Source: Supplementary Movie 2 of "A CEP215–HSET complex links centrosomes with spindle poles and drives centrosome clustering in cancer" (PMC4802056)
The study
The authors use gene targeting in the chicken B cell line DT40, with other vertebrate cells, to study how the centrosomal protein CEP215 and the minus end-directed microtubule motor HSET act in mitosis, and how centrosomes relate to mitotic spindle poles.

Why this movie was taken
It belongs to a set of live recordings of mitosis in wild-type and mutant DT40 cells. This cell is CEP215ΔHBR: both CEP215 alleles carry an in-frame deletion of aa468–665, the region called HBR. It expresses GFP-EB3, which binds growing microtubule ends (shown in grey; brighter means more signal). There is a single panel. Imaging was by spinning-disc confocal at 40 °C, with z-steps of 1.5 µm. The stated rate is 5 min per frame; the printed red clock (h:min:s) runs from 00:00:00 to 02:50:00. Many frames in the file appear to be repeats. No scale bar is shown.

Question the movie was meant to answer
How does mitosis proceed in a cell whose CEP215 lacks this region, and how are the centrosomes and spindle poles positioned relative to each other over time?

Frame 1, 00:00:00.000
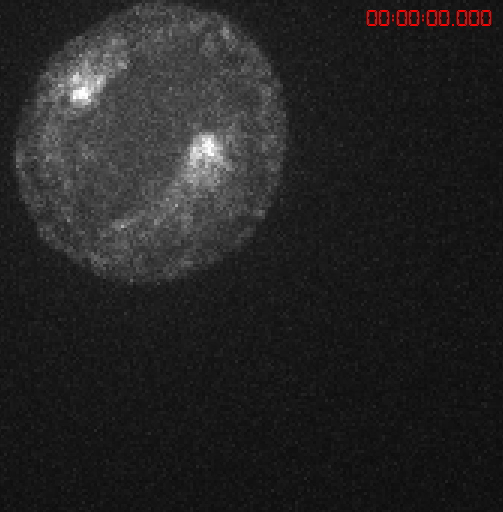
This DT40 cell appears to be in late G2 or prophase, with two centrosomes already separated and working as microtubule-organising centres on roughly opposite sides of a large nucleus. GFP-EB3 rides on growing microtubule ends, so the two bright foci report concentrated microtubule growth around each centrosome. The dim, even region between them is probably the nucleus, still excluding microtubules: no spindle crosses it, and microtubules from the more central focus sweep around its edge into the cytoplasm. The foci differ in shape and brightness, which could reflect unequal nucleation or simply their depth in the cell.

When the nuclear envelope breaks down, microtubules normally grow in among the chromosomes and assemble into a bipolar spindle. Motors such as dynein and HSET gather minus ends into focused poles, and each pole stays attached to a centrosome. CEP215 sits in the pericentriolar material, where it supports microtubule nucleation and, from other work, centrosome–pole attachment. The deleted HBR, as its name suggests, is probably where CEP215 engages HSET. The test is therefore whether this cell can still build focused poles and hold its centrosomes on them. Centrosome separation has evidently succeeded without the HBR; attachment cannot be judged until a spindle exists.

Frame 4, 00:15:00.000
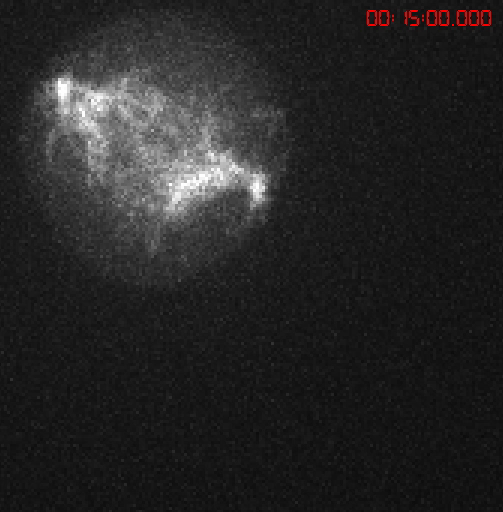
The nucleus has given way to a spindle: GFP-EB3-decorated microtubules now fill the formerly dim region, so the envelope has probably broken down and the cell is in prometaphase or later. The spindle has two ends, but neither converges neatly on a centrosome. At one end, microtubules finish in a broad, slanted band, and the compact focus that is probably the centrosome lies beyond it near the cortex, joined by a thin bridge. At the other, a similar focus sits outside the splayed bundles, though closer to them.

Both centrosomes therefore still appear to nucleate microtubules and remain tethered, but loosely. Cortical dynein pulling on astral microtubules probably draws them outward, while CEP215 lacking the HBR may fail to couple them, through HSET, to the minus ends of spindle fibres. Bipolarity evidently does not need tight attachment. An immature spindle could also look unfocused, so persistence of the gaps will be telling.

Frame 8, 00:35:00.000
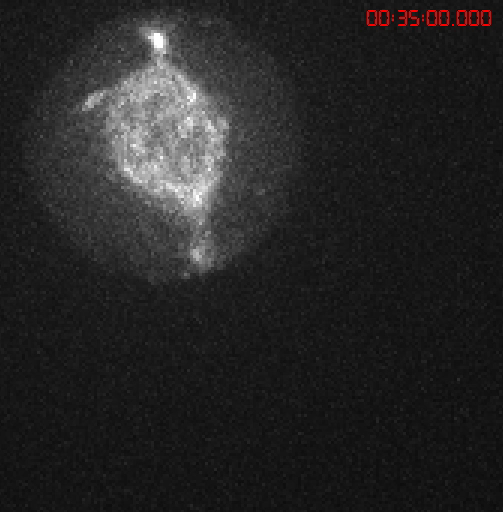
The microtubules have gathered into a compact, continuous spindle, yet both centrosomes still lie outside it, so spindle immaturity no longer readily explains the gaps. GFP-EB3 fills a broad diamond whose ends now taper, replacing the slanted band seen earlier. Pole focusing therefore proceeds at least partly without the HBR, probably through dynein–NuMA and remaining HSET activity. What remains defective is the coupling of centrosomes to those poles: each sits near the cortex at the end of a thin microtubule stalk, with the wider gap at the dimmer centrosome. Its weaker signal could mean less nucleation or a different depth.

The centrosome axis has turned by roughly 50° with little change in projected separation, and the spindle has turned with it, so the stalks probably still transmit cortical pulling forces. A short bundle also projects from the spindle's flank, perhaps fibres not gathered into a pole. No anaphase separation is evident; the cell is probably still in prometaphase or metaphase, although chromosomes are unlabelled.

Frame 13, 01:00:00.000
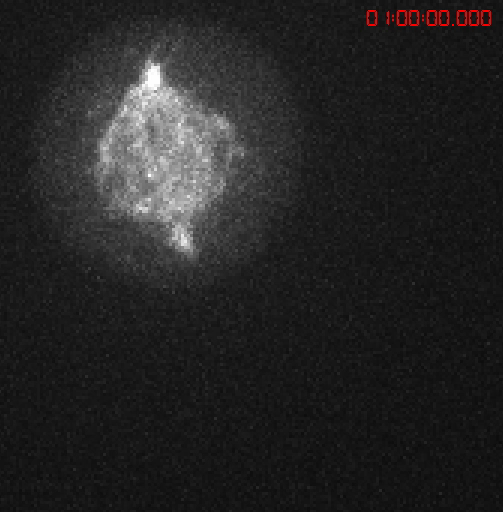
The centrosomes have been drawn back toward the spindle, so their displacement is at least partly reversible. The brighter centrosome now caps one spindle apex with no visible stalk; the other still protrudes, but on a much shorter neck. Their projected separation has fallen by about a quarter while the spindle body has barely changed length, so the gaps closed mainly by centrosomes moving inward. Weaker cortical pulling could allow this, or dynein–NuMA and residual HSET activity may be reeling in centrosomal microtubules; tilt may contribute.

Pole organisation remains uneven. At the protruding centrosome, the spindle ends bluntly, with a GFP-EB3-rich patch off to one side, perhaps fibres not gathered to the centrosome. The earlier flank bundle is gone, and microtubules now bulge from the opposite flank.

No anaphase is evident, so the cell is probably still in prometaphase or metaphase. This is only the third different image of a spindle: each is repeated unchanged while the clock advances, so the clock probably overstates the elapsed time, which at the stated 5 min per image would be about 10 minutes since a spindle was first seen. A prolonged mitosis cannot yet be claimed, since the paper's wild-type cell also shows three spindle images before anaphase.

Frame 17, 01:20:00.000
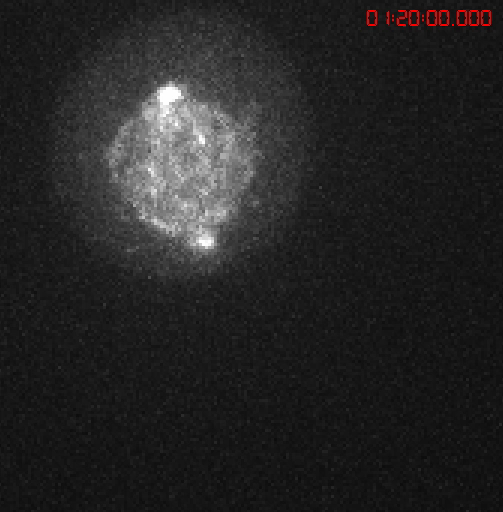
The second centrosome has now been drawn in as well, so both sit at or against the spindle ends. The neck at the formerly protruding centrosome has almost closed, and the distance between centrosomes has shortened by a further 8% or so, while the spindle body has become rounder and slightly longer at almost unchanged width. This supports inward movement of centrosomes toward spindle minus ends, probably by dynein–NuMA or remaining HSET acting without the HBR, perhaps against weaker cortical pull.

Contact is not the same as full integration. At the brighter centrosome, GFP-EB3 tracks fan directly into the spindle; at the other, a bundle along the spindle's edge ends just short of the focus, which sits beside a blunt apex. That second focus is brighter and more compact than before, suggesting stronger nucleation or simply a better focal depth.

The spindle still shows no anaphase elongation or midzone, so re-approach of the centrosomes has not yet been followed by mitotic exit. This is the fourth distinct spindle image, about 15 minutes after the first at the stated acquisition rate despite the longer reading on the clock. The paper's wild-type cell was already in anaphase by its fourth image, so any delay here is so far small.

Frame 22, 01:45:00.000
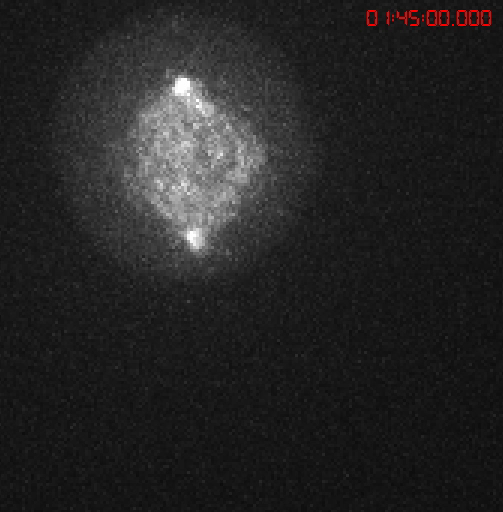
The spindle has now focused its ends onto both centrosomes, turning last frame's contact into something closer to true poles. Its rounded outline has become a diamond with nearly straight sides converging on each focus. At the second centrosome, the blunt apex and the short gap beside the edge bundle are gone, and at the brighter one a GFP-EB3-rich bundle runs directly down one flank.

The centrosomes remain almost the same distance apart, so unlike the earlier inward movement, this step came mainly from spindle fibres converging on them. Dynein–NuMA and residual HSET probably slide minus ends along centrosomal microtubules, so attachment without the HBR seems delayed or weakened rather than abolished. The spindle axis has also turned by about 10°, and a small tilt could exaggerate the taper.

GFP-EB3 still fills the spindle centre, with no midzone or anaphase elongation in this fifth distinct spindle image, probably about 20 minutes after the first. The cell therefore probably remains in prometaphase or metaphase, somewhat longer than the paper's wild-type cell, and whether this attachment lasts is still open.

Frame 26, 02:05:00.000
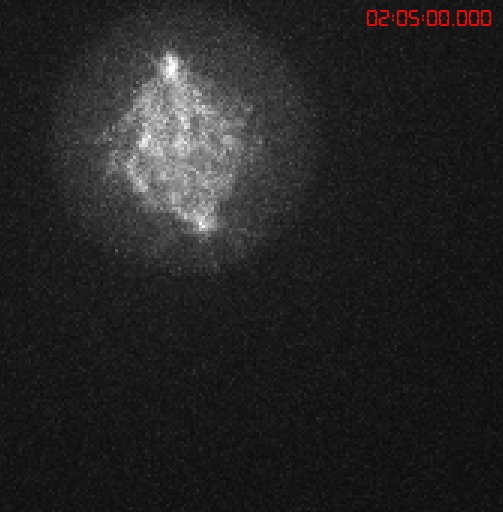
The attachment of both centrosomes has persisted, so by now they behave as working spindle poles even without the HBR. The spindle has turned slightly (under 10°) and shifted a little toward the cell's middle, by only a few percent of the cell's diameter, and both centrosomes travelled with it. Their separation changed by about 5%. Astral microtubules pulled by cortical dynein may reposition it, now without drawing the centrosomes far from the spindle, though part of the displacement is movement of the whole cell.

The poles are not identical. The second centrosome has merged into its apex, where a GFP-EB3-rich bundle along the spindle edge now runs right into it. Its focus is dimmer, through less nucleation or a shift in depth. The brighter centrosome is stretched along the spindle axis and protrudes slightly, so its coupling may still be looser.

Inside the spindle, GFP-EB3 is more uneven, with brighter streaks that may be microtubule bundles, and short wisps leave the flanks. There is still no midzone or anaphase elongation, so re-attachment has not immediately been followed by exit. This sixth distinct spindle image probably falls about 25 minutes after the first, which makes mitosis moderately longer than in the paper's wild-type cell rather than greatly prolonged.

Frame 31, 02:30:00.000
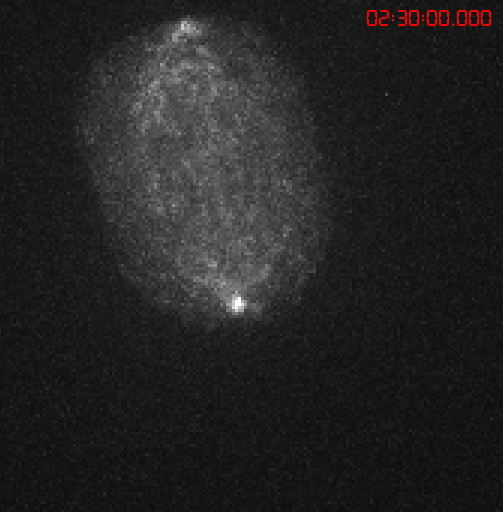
The cell has entered anaphase: its centrosomes are about 1.8 times farther apart, near opposite ends of a cell that has itself elongated. A mere change in tilt would not lengthen the whole cell this way. The checkpoint was therefore probably satisfied and APC/C activated since the preceding distinct image. At the stated 5 min per image, that is 25–30 minutes after a spindle was first seen, against 10–15 in the paper's wild-type cell; the clock, which runs on through repeated images, would give a far longer delay. Sliding of central-spindle microtubules and cortical dynein pulling on asters probably drive the poles apart.

The compact diamond has opened into faint, roughly axial GFP-EB3 tracks, consistent with spindle remodelling, though no distinct midzone band or cleavage furrow is visible. At the second centrosome, now the brighter, tracks converge directly on the focus in a V; the other is dimmer and more diffuse, but tracks still reach it. Both attachments thus appear to survive elongation without the HBR. Anaphase followed re-attachment, but probably did not require it, because another HBR-deleted cell from this study enters anaphase with its centrosomes still detached. With chromosomes unlabelled, accurate segregation cannot be judged.

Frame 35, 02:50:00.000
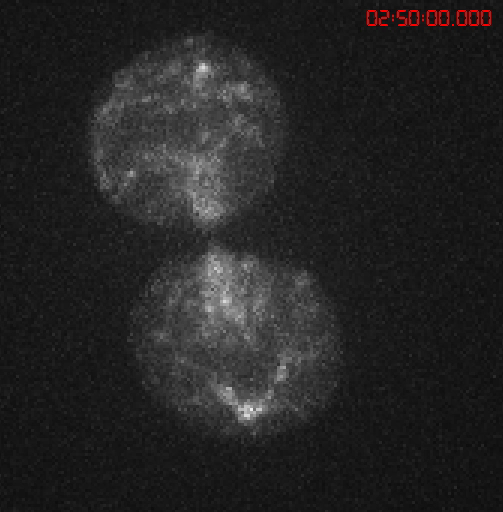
The cell has nearly or fully completed cytokinesis, and each daughter has inherited one centrosome. By the next distinct image the elongated anaphase cell has become two rounded daughters meeting at a very narrow waist, presumably through RhoA-driven actomyosin constriction; this took 20 minutes by the clock but perhaps only 5 at the stated image rate. GFP-EB3-rich bundles taper toward the waist from both sides, probably central-spindle microtubules squeezed toward a midbody. The dim gap between them could be the dense midbody overlap or a bridge out of focus, so abscission cannot be judged.

The foci are now about 1.2 times farther apart, each on the side of its daughter away from the waist. Microtubules from the second centrosome form a V around a dim region, probably a re-forming nucleus. The other focus is smaller, with only a short tail of signal, perhaps reflecting lower nucleation as mitosis ends, or depth.

Without the HBR, this cell therefore strayed from normal centrosome–pole coupling early, recovered it, and divided into two daughters with one centrosome each, after a mitosis that was probably only moderately long. Whether its chromosomes segregated correctly remains unknown.

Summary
GFP-EB3 reports where microtubules grow: at the centrosomes, in the spindle and later between the daughters. At 0:00 two separated centrosomes flank a probable intact nucleus. By 0:15 a bipolar spindle has formed, with both centrosomes outside its ends. At 0:35 the spindle has compact, tapered ends, but its centrosomes sit near the cortex on thin microtubule stalks, probably pulled outward by cortical dynein. One centrosome has returned to the spindle by 1:00 and the other nearly so by 1:20; their separation falls by about 30% while the spindle keeps nearly its length. From 1:45 to 2:05 spindle fibres converge on both centrosomes, probably through dynein–NuMA and residual HSET activity. Anaphase is under way by 2:30, and by 2:50 two daughters, each with one centrosome, are joined at most by a narrow waist. Spindle assembly and pole focusing thus proceed without the HBR, while centrosome attachment appears weak, late and, in this cell, recoverable.

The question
The movie answers partly. It shows clearly that this CEP215ΔHBR cell builds a bipolar spindle whose centrosomes are displaced from its ends (0:15, most plainly 0:35), draws them back (1:00–1:20), keeps them at the poles (1:45–2:05) and divides (2:30–2:50). The paper's wild-type recording keeps both foci at the spindle tips, so the displacement fits loss of the HBR, which lies within the CEP215 stretch reported to bind HSET (residues 300–700; PMC13159102).

The duration is uncertain. Only nine different images exist, repeated to fill 37 frames while the clock keeps running; another mutant movie stretches eighteen images to the same three hours. At the stated 5 min per image, first spindle to anaphase took 25–30 minutes, against 10–15 in the wild-type cell; the clock would give 110–135. Mitosis is probably moderately, not greatly, prolonged.

One cell per genotype cannot prove cause. HSET, centrosomes and chromosomes are unlabelled, so HSET's involvement, the identity of the foci and accurate segregation remain inferred. Tilt could alter the apparent gaps.

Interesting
First, the two centrosomes detach unequally: the dimmer one has the wider gap at 0:35 and returns later. Centrosome age or microtubule-nucleating capacity might set attachment strength. The asymmetry is fairly certain, its cause a guess. Imaging a centriole-age marker with γ-tubulin in many cells would test it.

Second, anaphase begins here only after both centrosomes have rejoined, yet rejoining seems unnecessary: in Supplementary Movie 4 another CEP215ΔHBR cell enters anaphase, about 40 minutes after spindle assembly, with its centrosomes still detached. Poor pole organisation may instead slow kinetochore attachment. The order is clear, the cause of any delay uncertain. Labelled chromosomes and Mad2, with checkpoint inhibition by an Mps1 inhibitor, would test this.

Third, a short microtubule bundle projects from the spindle flank at 0:35 and is gone by 1:00. It could be non-centrosomal minus ends not yet gathered into a pole, or a kinetochore fibre of a misaligned chromosome. Confidence is low from sparse frames. NuMA, kinetochore and chromosome markers at shorter intervals would distinguish them.

